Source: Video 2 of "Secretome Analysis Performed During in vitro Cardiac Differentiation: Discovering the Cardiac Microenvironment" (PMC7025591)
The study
The authors direct human embryonic stem cells (hESCs) towards heart muscle cells, mainly as three-dimensional embryoid bodies, and catalogue the proteins the cells secrete into the medium and extracellular matrix at several stages.

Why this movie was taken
It belongs to a check in a second differentiation model, a flat monolayer protocol, run on two hESC lines. This movie shows the H1 line at day 15 of the protocol; Supplementary Video 1 is the companion for the HES3 NKX2-5 eGFP/w line. It is a single greyscale view that looks like transmitted light, with no fluorescent marker described for this movie. Frame interval, duration, magnification and scale are not given. The file has 192 frames, about 70 of them distinct, so many are repeats. The paper does not name the structures visible in the field.

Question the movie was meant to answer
At day 15, does the H1-derived cell layer show any movement, and if so, where in the field and with what pattern over time?

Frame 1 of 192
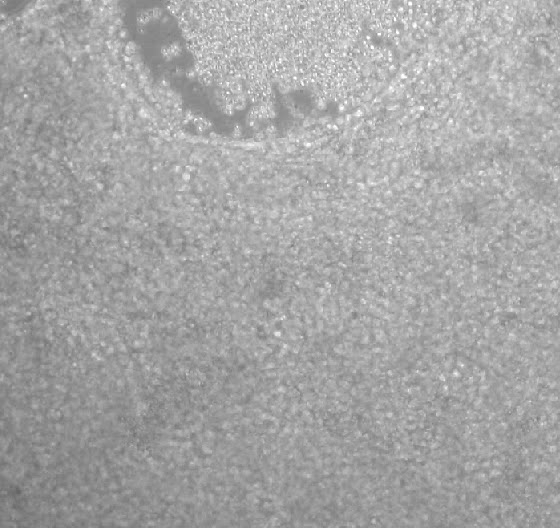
The H1 cells here have had fifteen days of directed differentiation as a flat sheet, long enough in comparable monolayer protocols for many to have become immature cardiomyocytes, usually mixed with stromal and other non-muscle cells. In such cardiomyocytes, an action potential admits calcium through L-type channels, the sarcoplasmic reticulum releases more, and calcium binding to troponin lets myosin pull on actin. Gap junctions pass the excitation between neighbours, and spontaneously firing cells set the pace, so a connected sheet shortens together and relaxes as calcium is pumped away. The movie tests whether this layer moves, where, and with what rhythm; without a marker, movement would be indirect evidence of muscle identity.

At this moment the cells form a dense, nearly confluent layer, packed so tightly that single outlines are hard to trace. The layer is interrupted by a curved, smooth gap, probably bare substrate, which partly separates it from a coarser, granular patch of cells or rounded, loosened material. Along the gap's rim the tissue looks streaked parallel to the edge, as if cells there were stretched under tension, perhaps after the sheet pulled itself apart. The gap edge will make a good strain gauge, but one still frame cannot say whether the tissue is contracted, relaxed or quiescent.

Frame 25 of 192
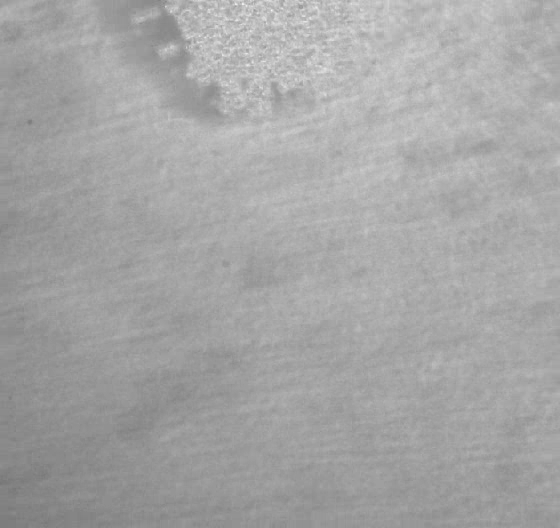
The sheet fires its first recorded contraction, and the pull comes in two opposite strokes. In the opening frames the layer is not yet at rest: it creeps slightly away from the granular patch, ever more slowly, and settles by about frame 16, as if finishing a contraction that began before the recording. A first smear at frame 22 then traces the whole dense layer pulled away from the patch, widening the gap by almost half. By 25 it is swinging back the other way fast enough to draw every cell into a long streak.

The patch only blurs slightly and a clump in mid-gap stays beside it, whereas the rounded cells along the rim streak with the sheet. A knock to the dish should have blurred everything alike, so the difference favours tissue-generated shortening over a patch that is anchored or weakly coupled.

Such sudden, widespread movement fits cardiomyocytes excited almost together through gap junctions and shortened by calcium-activated myosin. The early stroke probably comes from muscle on the gap's outer side shortening first, before a stronger or later region pulls back. In other stem-cell-derived heart sheets, contraction starts at several sites even though excitation spreads one way [PMC7511828]. Some moving cells may be passive passengers, and one event cannot establish rhythm.

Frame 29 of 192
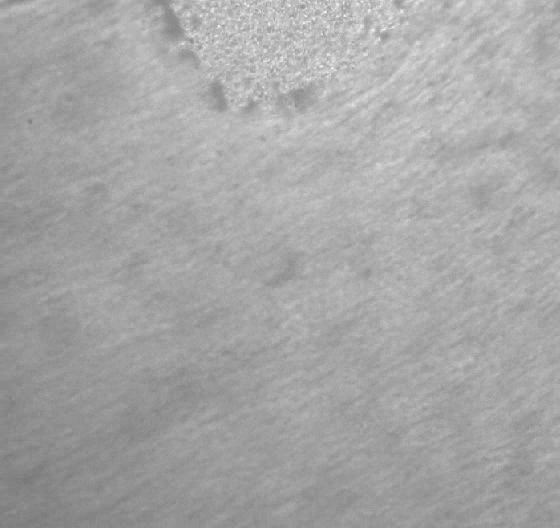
The sheet has passed its peak and is already recoiling fast. The main stroke has carried tissue on the gap's side of the patch about one gap width from its first turning point, almost closing the gap and exposing more of the patch on the opposite flank. The streaks at 29 begin at that far position and run most of the way back toward rest. Because tissue and patch are displaced relative to each other, this is strain within the culture, not the whole dish sliding.

At the peak, tissue on the gap side lies about twice as far from its resting place along the main direction of travel as tissue at the opposite side of the field. The layer between is therefore shortened by roughly 4 to 5% in that direction and slightly stretched across it, so active or passive shortening occurs within the view, beyond simple sliding. The streaks are shorter and more oblique than in the main stroke, so the return is slower and follows a different axis. Muscle regions relaxing out of step, or uneven passive stiffness, could turn the path.

The patch's visible outline changes with the sheet's position, so it may lie beneath the layer and be seen through an opening that travels with the beating tissue.

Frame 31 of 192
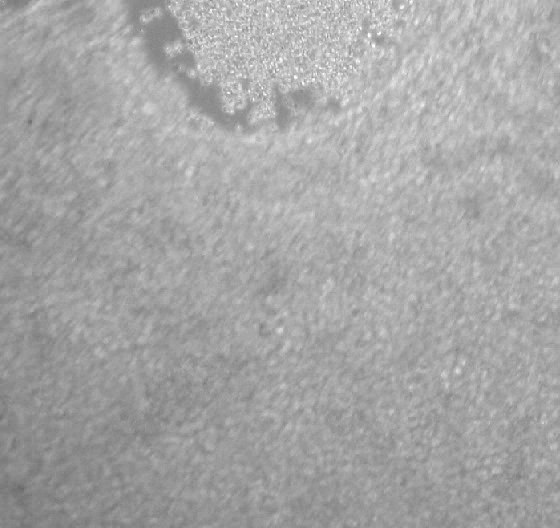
The sheet is now in the later, slower part of its recoil, as expected when a beat relaxes. Its rim has drawn back from the granular patch, reopening the curved gap as a continuous channel much like the one before the beat. Streaking has shortened until grainy cell texture is visible again across most of the layer, so the tissue has slowed, though slight oblique smearing shows it has not fully stopped.

In cardiomyocytes, SERCA returns calcium to the sarcoplasmic reticulum and the sodium-calcium exchanger exports some. Troponin then loses calcium, crossbridges detach, and stretched matrix, cell attachments and titin can pull the tissue back. That probably happens here, although a pull from muscle outside the field could also help. The return argues against tearing or one-way retraction.

The receding rim uncovers lobes and small clumps beside the patch, which itself barely shifts, supporting a sheet that slides over a more anchored layer. One cycle still cannot establish rhythm.

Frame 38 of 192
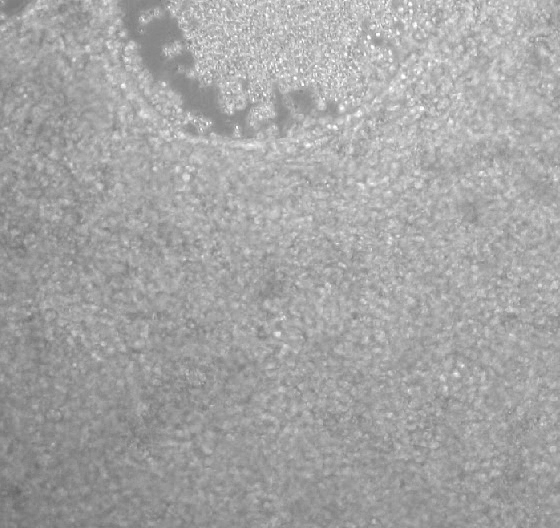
The sheet is completing its relaxation: the recoil has slowed, with most of the remaining travel made early and only a slight further drift at the end. Cell texture is now sharp across the layer, and the rim and a bright cell cluster near it have moved a little farther from the granular patch, widening the gap. The patch's lobes hold their positions, so the motion is still relative to anchored material.

A decelerating return is what a viscoelastic tissue would show as the last crossbridges detach and stretched matrix and cytoskeleton give back their stored strain. It is probably passive, though movement alone cannot exclude lingering weak tension, and return to the focal plane may add to the sharpness.

Fine lines curving along the rim remain although neighbouring cells are no longer smeared, so they are likely real structure: aligned cells or matrix under edge tension, or a folded lip. The sheet is near rest; a second beat is still needed to judge rhythm.

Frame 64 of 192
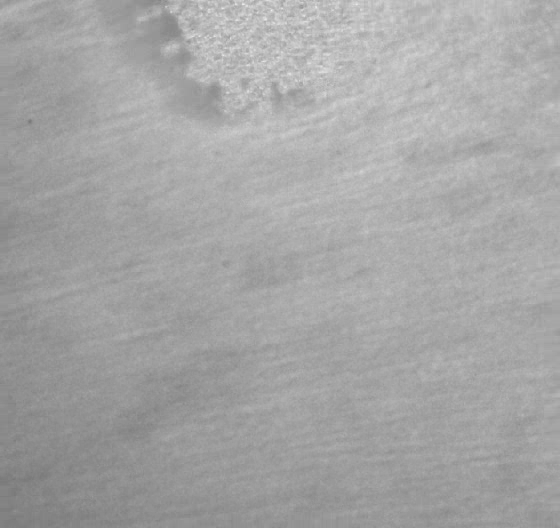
The sheet has fired again: a second contraction follows a slow settling and a short true rest, so the movement recurs. The layer keeps creeping away from the granular patch until about frame 51, then holds still for only a few views. At 61 a first smear again traces the sheet pulled away from the patch, and at 64 it is swinging back in long oblique streaks, its rim blurred across the gap. The patch keeps its lobes with slight smearing. Repeating the same two opposite strokes argues further against a chance knock and suggests the same muscle pulls against the same anchorage.

One thing has not returned: the clump in mid-gap settled a little closer to the patch after the first beat, so the sweeping rim or the fluid it moves probably pushed it.

Mechanical silence need not be electrical silence. In other stem-cell-derived cardiomyocytes, weak inward-rectifier potassium current and a funny current let the membrane depolarise slowly to threshold [PMC8235371]. Pacemaking of that kind probably occupied this rest, but the pacemaker site is not visible.

The two onsets lie twelve separate exposures apart, about 37 to 39 frames; without a time scale this gives no rate, and a third beat is needed to test regularity.

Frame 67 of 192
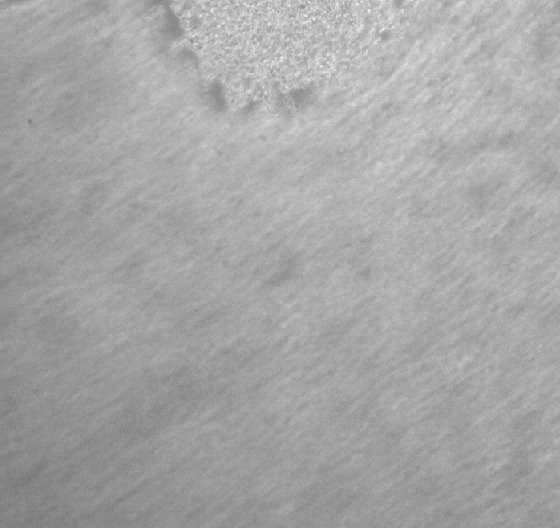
The sheet has turned at its second peak and is recoiling along much the same path as in the first beat. The streaks start where the main stroke ended, with the rim pushed over the gap, and run most of the way back toward rest. On the gap side only shadowed pockets remain and the small clumps by the rim are veiled, while more of the granular patch is uncovered on the opposite flank. The streaks are shorter and steeper than in the main stroke, so the return is slower and takes another line.

Because the same turn follows onset at the same stage in both beats, it probably reflects a fixed layout of muscle and anchorage. In cardiomyocyte monolayers, cells often lie in differently oriented domains, so their summed pull can change axis as regions shorten or relax out of step; unequal passive stiffness could do the same.

The patch's grains are smeared only slightly, with a shift of roughly a twentieth to a tenth of the sheet's excursion. The patch is therefore tugged a little by the sheet, rather than rigidly fixed.

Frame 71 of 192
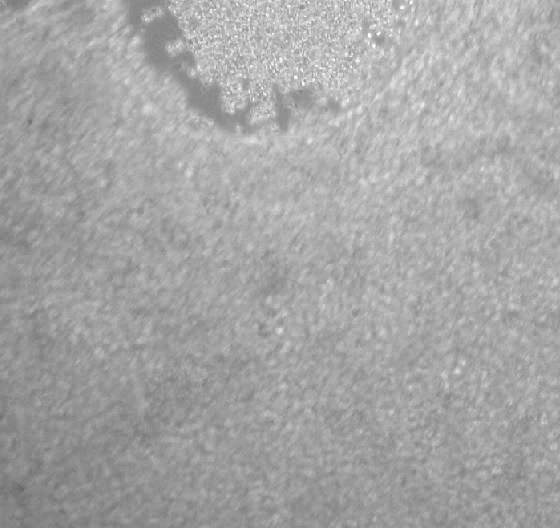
The sheet is well through relaxation from its second beat: more than four fifths of its peak displacement has been recovered, and the curved gap has reopened to nearly the shape it had at this stage of the first beat. The clumps near the rim reappear and the patch's lobes stand clear, so the same tissue has been displaced and restored twice without obvious tearing. That points to an elastic restoring load, probably matrix, titin and cell attachments, that pulls the layer back as calcium falls and crossbridges detach.

Cell grain has returned over much of the layer, but steep oblique smearing persists, and tissue near the gap's rim still has farther to go than distant tissue, so recoil is uneven. Tissue near a free edge is less constrained and may travel farther; slower local relaxation could do the same.

Fast recoil is already under way about three frames after strong streaking, and this slower stage is reached after about seven here and six before. That suggests a similar contraction course, although repeated frames blur the timing and any plateau at the peak must be brief.

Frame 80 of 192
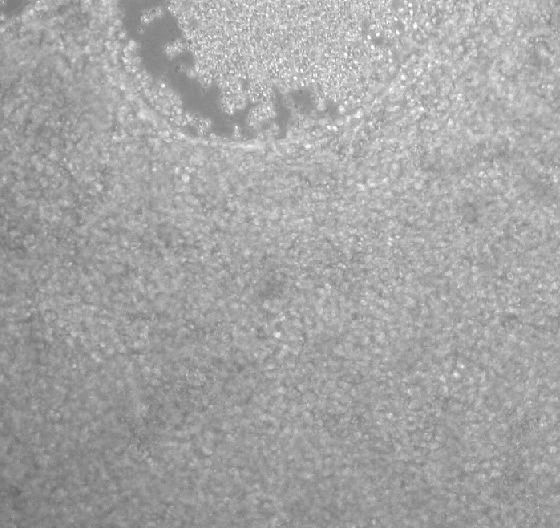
The sheet is close to rest after its second beat but is still settling. Most of the oblique smearing clears in one exposure and the rest in the next, and cells near the rim then creep away from the granular patch in ever smaller steps. At this point only about 4% of the peak displacement remains. Fast recoil with a slow tail repeats the first beat and fits crossbridge detachment as calcium falls, followed by viscoelastic settling of matrix and cytoskeleton; a little fading active tension would look the same.

The gap nearly regains its resting outline and the sheet shows no obvious lasting displacement. The clump in mid-gap does: it lies closer to the patch than before this beat, as it did after the first, so each sweep of the rim probably nudges it one way.

With motion almost stopped, a narrow fringe of rounded, granular cells is clear between the gap and the curved lines along the rim. It had smeared together with the sheet, so it is probably attached and carried along, though whether its cells contract cannot be told. The lines probably mark a thickened or folded sheet edge, or matrix under edge tension. A third onset is still needed to judge regularity.

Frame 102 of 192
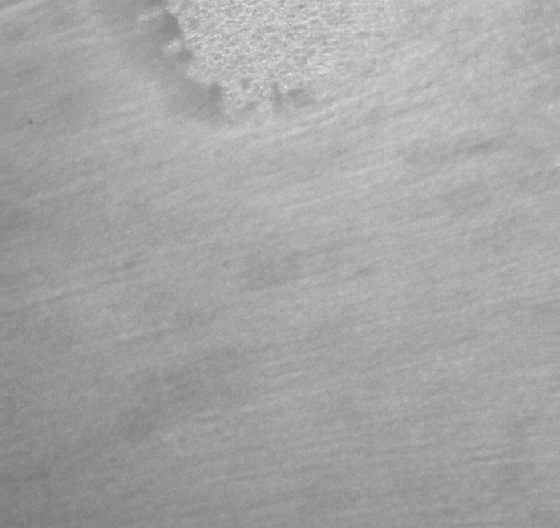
The sheet is contracting for a third time, and the recurrence now looks close to rhythmic. It goes on settling until about frame 89 and then rests. First smearing appears at 98, again twelve separate exposures after its counterpart in the previous beat. This favours a steady pacemaker over sporadic firing, though three beats are few.

The onset exposure holds rest and movement together: sharp texture shows faintly beneath a smear that leads away from the granular patch, so the first stroke began partway through it and again widened the gap. By 102 the streaks have lengthened and tilted as the sheet reverses and its rim sweeps over the gap. Most of the field starts within the same fraction of an exposure, with no resolved wavefront, which fits rapid gap-junction spread, although mechanical pull could move passive cells just as quickly. Tissue on the patch's opposite flank keeps slightly more of its resting texture, as it did in both earlier onsets; it may start a little later, or include some anchored material.

The granular patch's grains are drawn into short dashes, so it is tugged again, much less than the sheet.

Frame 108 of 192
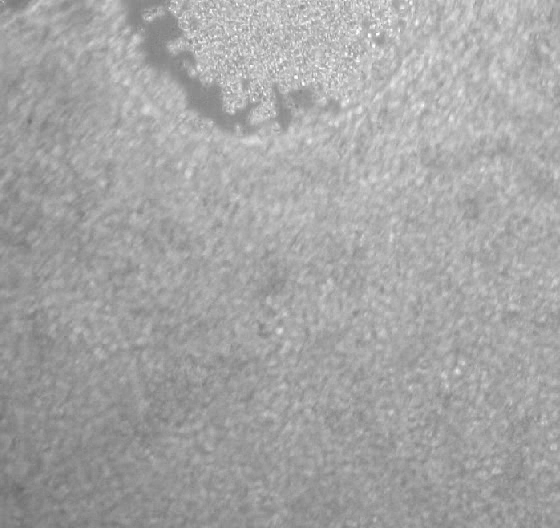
The sheet recoils from its third beat, so two opposing strokes and a relaxation have now followed the same sequence three times. By 104 it has already turned: the streaks run back from the position in which the rim covers most of the gap. By 108 the rim has drawn back, the clumps beside it reappear, and cell texture has returned across most of the layer. Fast recoil begins within about three frames of strong streaking and is largely over by six, suggesting a similar contraction course each beat, probably set by calcium release and removal.

The axis of blur turns progressively through the beat, from slightly the other way in the first outward pull, through shallow in the main stroke, to steep in the last of the recoil. The outward and return paths do not coincide, so the tissue travels a curved loop rather than retracing one line. Muscle regions shortening and relaxing out of step could produce this, as could uneven passive stiffness. The residual smearing shows that relaxation is not quite finished.

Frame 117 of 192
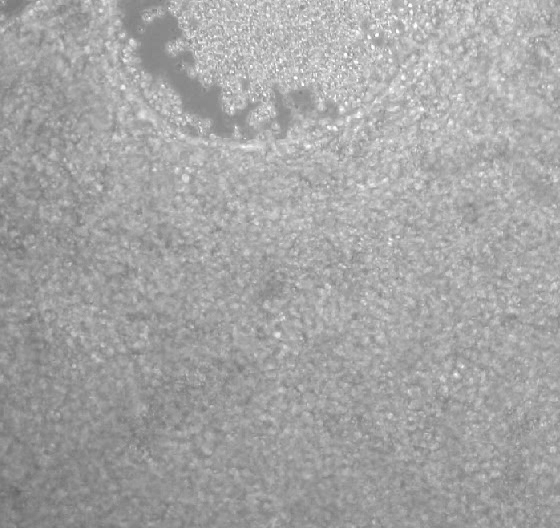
The sheet has almost finished relaxing from its third beat. Most of the oblique smearing clears in one exposure, and a bright cell near the rim then creeps farther from the granular patch in ever smaller steps. About 4% of the peak displacement is still to be recovered at this point, so the tail continues. Fast recoil followed by slow settling now ends all three beats, as expected if crossbridges detach first and matrix and cytoskeleton settle after them.

The late recoil is not confined to tissue beside the patch: it reaches well into the layer on the gap's outer side, where remaining travel is large, and is smaller in tissue farthest from the gap. It is therefore regional rather than an edge effect, probably graded by distance from firmer anchorage or from the most strongly contracting muscle.

The gap nearly regains its resting outline and no residual shortening visibly accumulates, so relaxation keeps pace with the beat rate. Calcium removal is probably fast enough to finish between beats. The mid-gap clump, however, has again been left nearer the patch. If the rhythm is steady, strong streaking should return near frame 140.

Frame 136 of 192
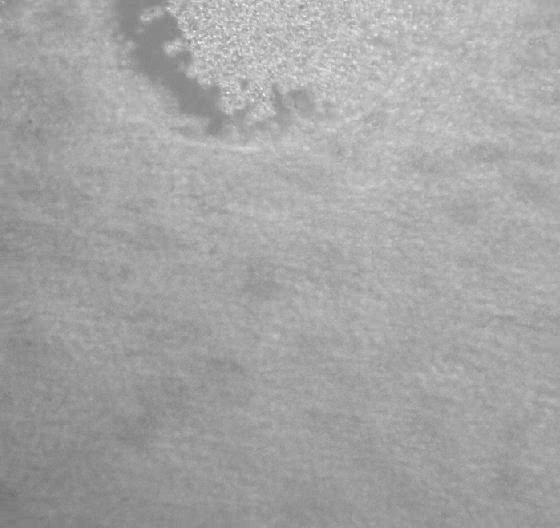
The sheet begins a fourth contraction after settling and a brief rest, which strengthens the case for steady spontaneous pacing. This is the first, outward stroke: the layer is being pulled away from the granular patch, so the rim retreats and the gap widens before the main stroke comes. First smearing again follows its counterpart in the previous beat by twelve separate exposures, so the timing agrees with strong streaking expected a few frames later, near 140.

The shallow smear has the same tilt as in earlier onset exposures, so excitation probably recruits the same muscle layout each time. More of this exposure is spent moving than in earlier onsets, so the beat starts slightly sooner relative to the camera, but by only a small part of the cycle. The fringe of granular cells along the rim blurs with the sheet, while the patch keeps most of its grain and lobes. The bright rim line persists because it has barely moved for part of the exposure and lies nearly along the motion. No wavefront is resolved, which fits rapid gap-junction spread. The early pull toward the gap's outer side hints that muscle there shortens first, but does not locate the pacemaker.

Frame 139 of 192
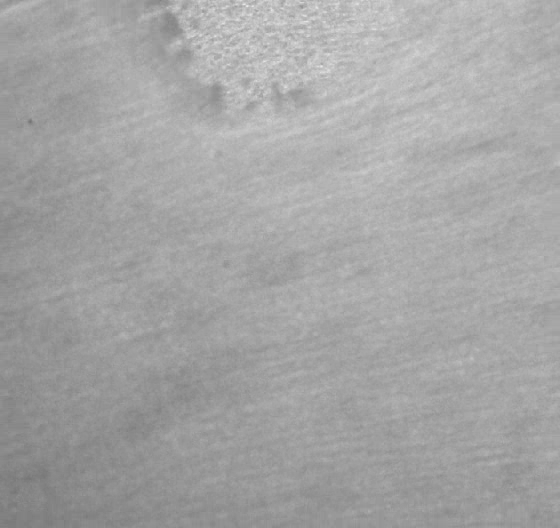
The sheet is now in the main stroke of its fourth beat, having reversed from the outward pull. Long oblique streaks span the dense layer, and the blurred rim sweeps across the gap, veiling most of it. In this one exposure, tissue on the gap side swings toward the granular patch by about the gap's own width. Tissue on the opposite side travels less far past its resting place, so the layer between is shortened rather than sliding as a rigid block. The streaks also fan, steeper beside the patch and shallower in the tissue farthest from it. Differently oriented muscle domains or uneven anchorage probably explain this. The patch's grains are drawn into short dashes, so the pull reaches it again, but weakly.

The bright rim line, still visible in the outward stroke, now dissolves into the blur as the edge moves farther.

Four beats have come at a constant spacing of twelve separate exposures, about 37 to 38 frames. That favours steady spontaneous pacing; small differences between counted frame numbers come from repeated frames and do not indicate acceleration.

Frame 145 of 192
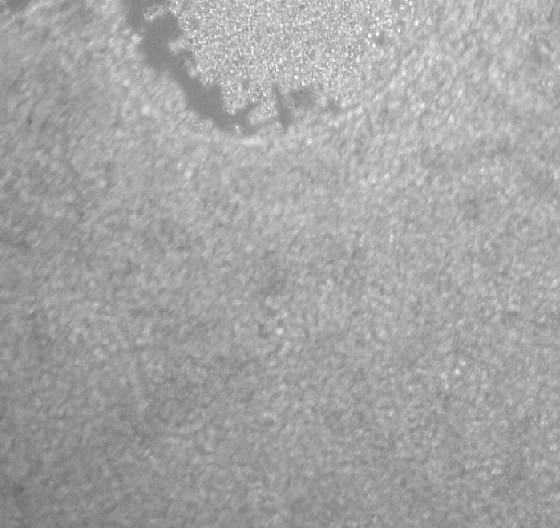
The sheet turns at its fourth peak and recoils. By 142 it is already on the way back, its shorter, steeper streaks starting from the position where the rim leaves only shadowed pockets of the gap. By 145 the rim has drawn back, the gap has reopened and cell texture has returned, with about five sixths of the peak displacement recovered. From first smearing to this point, the fast movement fills roughly a quarter of the cycle, leaving a slow tail and a rest in which calcium stores can probably refill.

The peak reached by tissue on the gap's side is nearly the same in all four beats, so there is no strong-weak alternation of the kind unstable calcium cycling could produce.

The granular patch's grains are already round while the sheet still streaks, so the patch receives only a small part of the pull, mainly in the fast phase. Faint oblique smearing now lingers beside the patch and on the gap's other flank, but scarcely in distant tissue, supporting regionally graded recoil that is not quite finished.

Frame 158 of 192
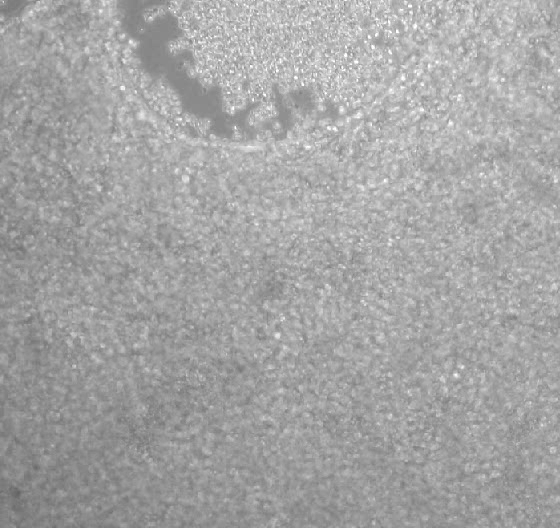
The sheet is nearly at rest after its fourth beat. Most of the oblique smear clears in one exposure across the layer, including the tissue on the gap's far flank, and the remainder in the next. Bright cells near the rim then creep farther from the granular patch in shrinking steps, with about 3% of the peak displacement still to go. All four beats now end in fast recoil and a slow tail, and the sheet's resting position has barely changed, so no lasting shortening or obvious damage is building up.

Loose material tells a different story. The clump in mid-gap has moved another step toward the patch and now looks like one of its lobes, displaced by about one to two cell widths in all, and the open gap is slightly larger than at the start. Each sweep of the rim, or the fluid it pushes, probably drives it a little in one direction.

The patch's grains are as crisp here as late in the recoil or crisper, so nothing suggests that it shifts in height.

During the rest L-type calcium channels probably recover from inactivation and pacemaker cells drift back toward threshold, though neither is visible. At the previous spacing, strong streaking should return near frame 176.

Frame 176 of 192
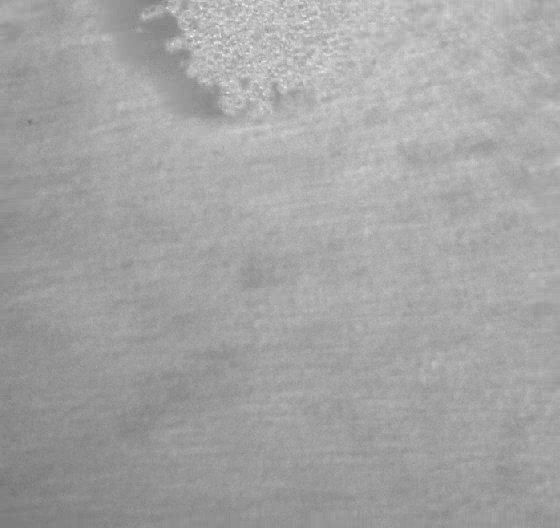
The sheet fires a fifth contraction, with strong streaking back at the predicted frame 176. First smearing, at 173, again comes twelve separate exposures after the previous onset. It falls later within its exposure, so this last interval was slightly longer, by a few per cent if exposures are evenly spaced. Steady spontaneous pacing is the best reading, and no stray twitch interrupts the settling and rest.

The beat again opens with a pull away from the granular patch. At 173 the sheet spends most of the exposure at rest, so cells, fringe and patch all stay recognisable beneath a faint outward smear. The rounded fringe keeps about as much of its resting texture as the deeper sheet, so it starts with it. By 176 the rim has visibly retreated, spreading the gap's shadow over its outer side, before the layer sweeps back in long streaks. The same early outward pull in every beat suggests that muscle on the gap's outer side shortens first, though this does not locate the pacemaker.

The streaks are nearly level on the patch's opposite flank here and more tilted in the gap-side tissue, probably because this exposure includes the turn between the two strokes.

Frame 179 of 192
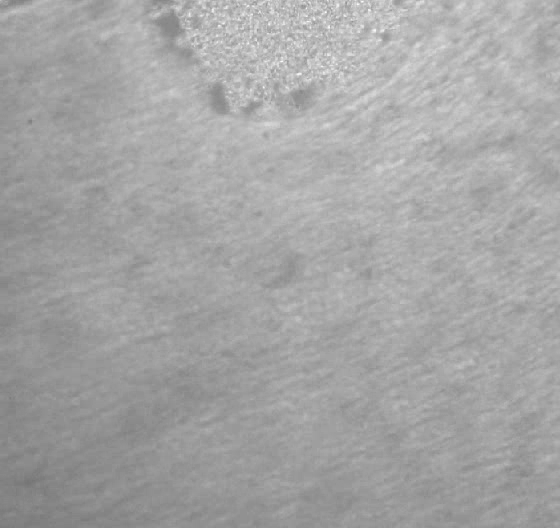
The sheet has passed its fifth peak and is starting to recoil along the same route as before. The streaks run back from the position in which its rim closes over most of the gap, leaving isolated shadowed pockets and hiding the lobes on that side of the granular patch. On the opposite flank the rim has drawn away, uncovering more of the patch and widening a small pocket there. Both margins move the same way, so the tissue around the opening is mainly carried past the patch rather than cinched around it, probably by stronger muscle on one side.

Streaks are shorter everywhere than in the main stroke and steepest on the patch's uncovered flank, so the cells are slower and have turned. Stretched matrix and cell attachments probably now outweigh a falling crossbridge force.

The farthest position on the gap side matches that of the earlier beats to within a few per cent along the main direction of travel, and the turn comes at the same stage after strong streaking. Neither fatigue nor faltering excitation is evident, though small differences in strength could be missed.

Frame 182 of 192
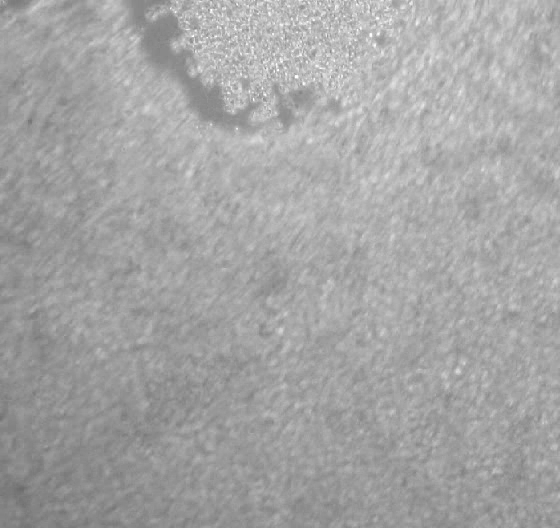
The sheet is finishing the fast part of recoil from its fifth contraction, with more than four fifths of the peak displacement recovered about six frames after strong streaking, so the time course still looks stable. Its rim has drawn away from the granular patch, reopening the gap as a nearly continuous channel. The patch's lobes reappear with their edges intact, which fits a sheet sliding over them rather than crushing or dragging them.

The remaining streaks are short and steep, and lie close to the direction in which the rim withdraws. They therefore record recoil itself: crossbridges are probably releasing as calcium falls, and stretched matrix and attachments are pulling the cells back. The smearing is clearest in tissue flanking the patch, while cells farthest from it have largely regained their grain, so relaxation is again regionally uneven and unfinished.

A few bright specks at the rim stay sharp while neighbouring cells blur. They are probably particles held on the substrate, or points at the edge that have already slowed.

